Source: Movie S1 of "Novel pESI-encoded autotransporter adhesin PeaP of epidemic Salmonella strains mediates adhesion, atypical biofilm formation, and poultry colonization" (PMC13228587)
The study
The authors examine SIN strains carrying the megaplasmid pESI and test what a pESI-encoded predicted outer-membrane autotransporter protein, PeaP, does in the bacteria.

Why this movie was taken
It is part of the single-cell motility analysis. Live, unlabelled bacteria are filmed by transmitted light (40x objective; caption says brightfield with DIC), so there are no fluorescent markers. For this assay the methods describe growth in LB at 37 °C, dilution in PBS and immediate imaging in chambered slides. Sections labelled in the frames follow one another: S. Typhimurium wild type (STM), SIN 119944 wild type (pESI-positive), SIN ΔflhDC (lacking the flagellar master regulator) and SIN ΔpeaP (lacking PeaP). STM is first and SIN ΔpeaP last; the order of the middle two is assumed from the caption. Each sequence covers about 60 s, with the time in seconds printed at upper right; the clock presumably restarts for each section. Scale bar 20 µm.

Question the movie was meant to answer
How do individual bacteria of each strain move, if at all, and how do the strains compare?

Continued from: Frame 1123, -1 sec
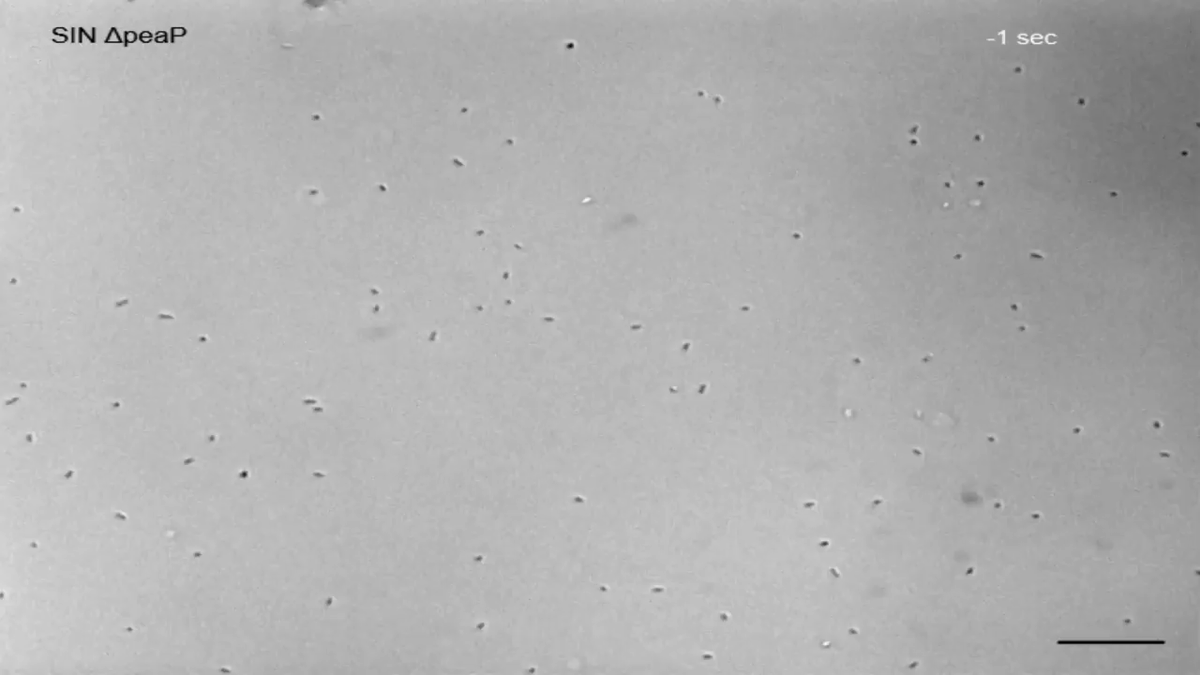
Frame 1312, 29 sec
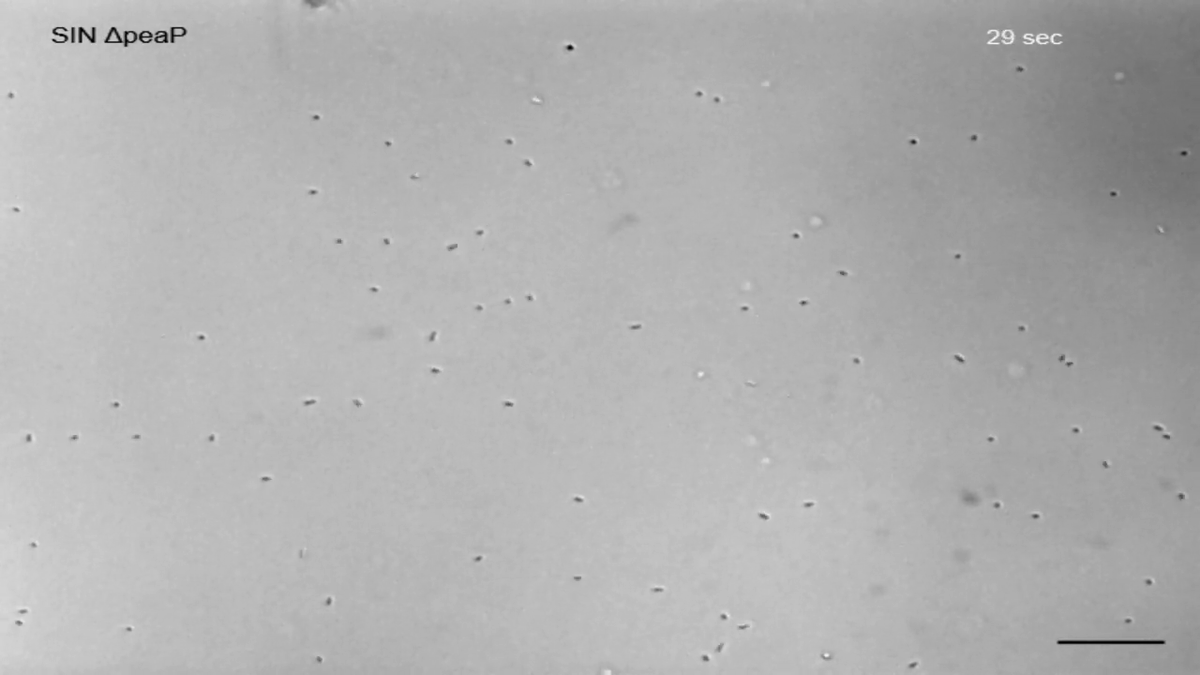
*S.* Infantis ΔpeaP splits into two behaviours: about 45 of roughly 80 in-focus cells are anchored and most others are swimming. The free rods follow directed paths at a median of about 19 µm/s, with over a hundred such paths in these 30 s. They head in all directions at once, which bulk flow cannot do. PeaP is therefore not needed to build or turn flagella, and the contrast with ΔflhDC, where loose cells only diffuse, is clear.

About 36 cells are free in the focal layer at any moment, against only one to three in the parent, although the parent's field held twice as many cells. That is what I expected if PeaP supports attachment, so the idea gains some support. The few swimmers in the parent field were no slower than these, so the difference lies in how many cells swim more than in how fast. Without PeaP, cells may make weaker contacts and stay free, or more of them may switch their motors on. Anchorage clearly persists, so other adhesins probably contribute. Still, one field per strain cannot exclude differences in focal depth, glass or settling time.

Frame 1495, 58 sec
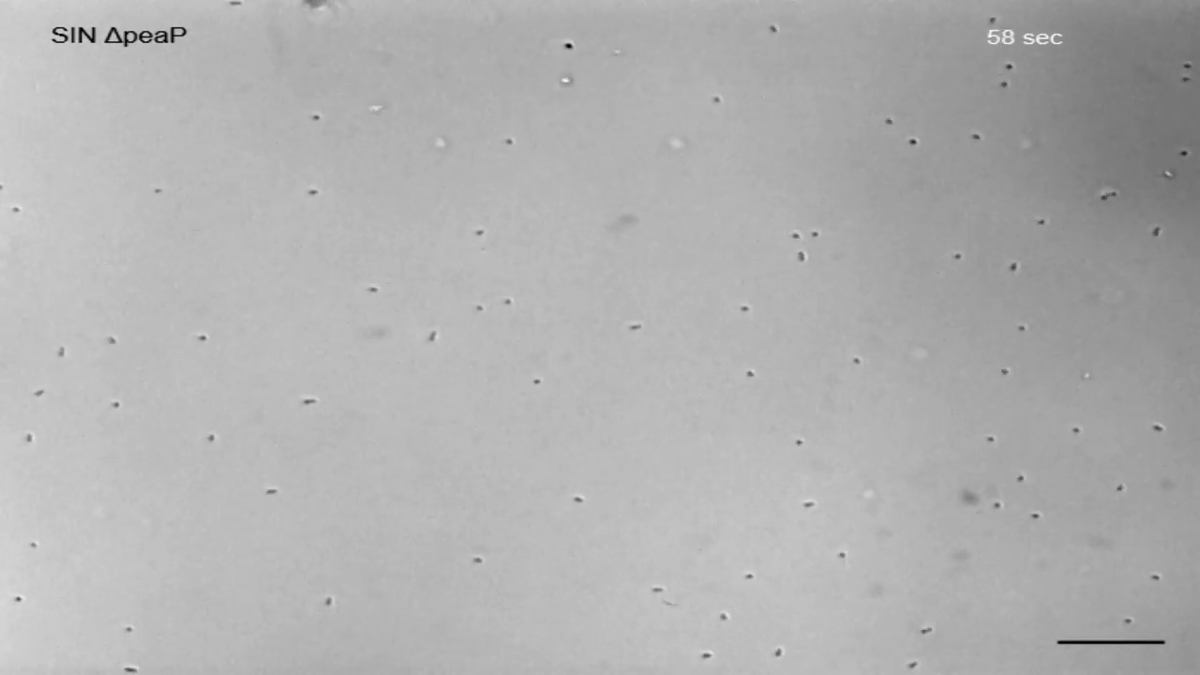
*S.* Infantis ΔpeaP keeps both behaviours to the end of the minute, with about 43 cells anchored and some 36 free in the focal layer, most of them still swimming at about 19 µm/s with no slowing. Swimmers often pass close to anchored cells and usually carry on.

Cells also pass between the two states. A rod held in the upper part of the field for the first half-minute lets go at about 29–30 s and moves off at roughly 10–17 µm/s. Another stops at lower left near 40 s, stays about 7 s and swims away. In contrast, one swimmer stops among the right-hand cells at about 32 s and a second beside an anchored cell at about 40 s, and both stay. So adhesion without PeaP can begin anew, but some holds are short and do not stop the motor for good.

About four in ten anchored cells also shift detectably between half-seconds, against one in ten in the parent and in ΔflhDC. Looser holds would explain this, perhaps with flagella tugging on the body, although a similar share does so in *S.* Typhimurium. Fewer cells held, more swimming and reversible contacts are consistent with PeaP promoting attachment or restraining motility. Repeated fields are needed to separate these from differences in settling or focal depth.

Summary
*Salmonella* swims by turning flagella with motors driven by proton motive force; FlhDC switches on the genes for this machinery. Surface adhesins can hold the same cells to glass, so each field reflects both propulsion and attachment. In *S.* Typhimurium (0–60 s), about 25 of some 60 in-focus cells stayed fixed while most others swam in all directions at a median of about 16 µm/s. In *S.* Infantis 119944, about 157 cells held position through 60 s, but a handful of free cells swam past at roughly 18–28 µm/s and one slow mover joined the layer at 25 s. In ΔflhDC, no cell swam: 14 stayed attached, and loose cells only diffused, at about 0.2–0.5 µm²/s. In ΔpeaP (clock −1 to 58 s), about 43–45 of 80 cells stayed anchored while most others swam at about 19 µm/s, and a few stopped at the glass or let go. PeaP is therefore dispensable for motility, and its loss may leave more cells free.

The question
The movie answers how each strain moves. *S.* Typhimurium and ΔpeaP swim, with about 200 directed paths each and no shared direction, so flow is excluded. ΔflhDC does not swim: the same method finds only diffusing and attached cells over 0–60 s. The *S.* Infantis parent swims too, but only a few of its roughly 160 cells are free at all; those few, seen mainly at 15–18 and 33–52 s, are no slower than ΔpeaP. The comparison between ΔpeaP and its parent is thus clear in how many cells move but not in why: one field per strain cannot separate a PeaP effect from settling, glass or focal depth. Half-second steps give speeds that are lower limits, and they do not resolve tumbles. The small speed difference between *S.* Typhimurium and ΔpeaP should not be over-read from single fields.

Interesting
1. *S.* Infantis 119944 anchors far more cells than ΔpeaP (about 157 against 43–45) and has almost none swimming in view, yet its few swimmers are fast. PeaP might act as an adhesin, or its loss might change how many cells run their motors or alter other surface structures. Confidence is low to moderate. Complement *peaP*, then count attached cells in replicate chambers after fixed settling times and a controlled rinse; measure free-swimmer speeds in bulk fluid.

2. Attachment is reversible in the swimming fields. *S.* Typhimurium and ΔpeaP cells stop for 7–10 s or longer and then swim off, and four to five in ten of their anchored cells shift detectably between half-seconds, against one in ten in the parent and ΔflhDC. ΔflhDC cells also stay attached, so flagella are not essential for holding on, though they may raise encounter rates or tug cells loose. I am confident of the individual releases, less so of the cause of the jitter. Compare all strains with a paralysed-flagella mutant (Δ*motA*) and fimbrial mutants, using time-matched counts of arrivals and releases.

3. One parent rod swung around a single spot for 60 s, probably tethered at one pole. A working motor or Brownian torque could turn it. I am fairly sure of the tether, unsure of the drive. Film at 100 frames per second or more, then add CCCP, which collapses proton motive force: steady rotation should stop, while thermal swinging should continue.

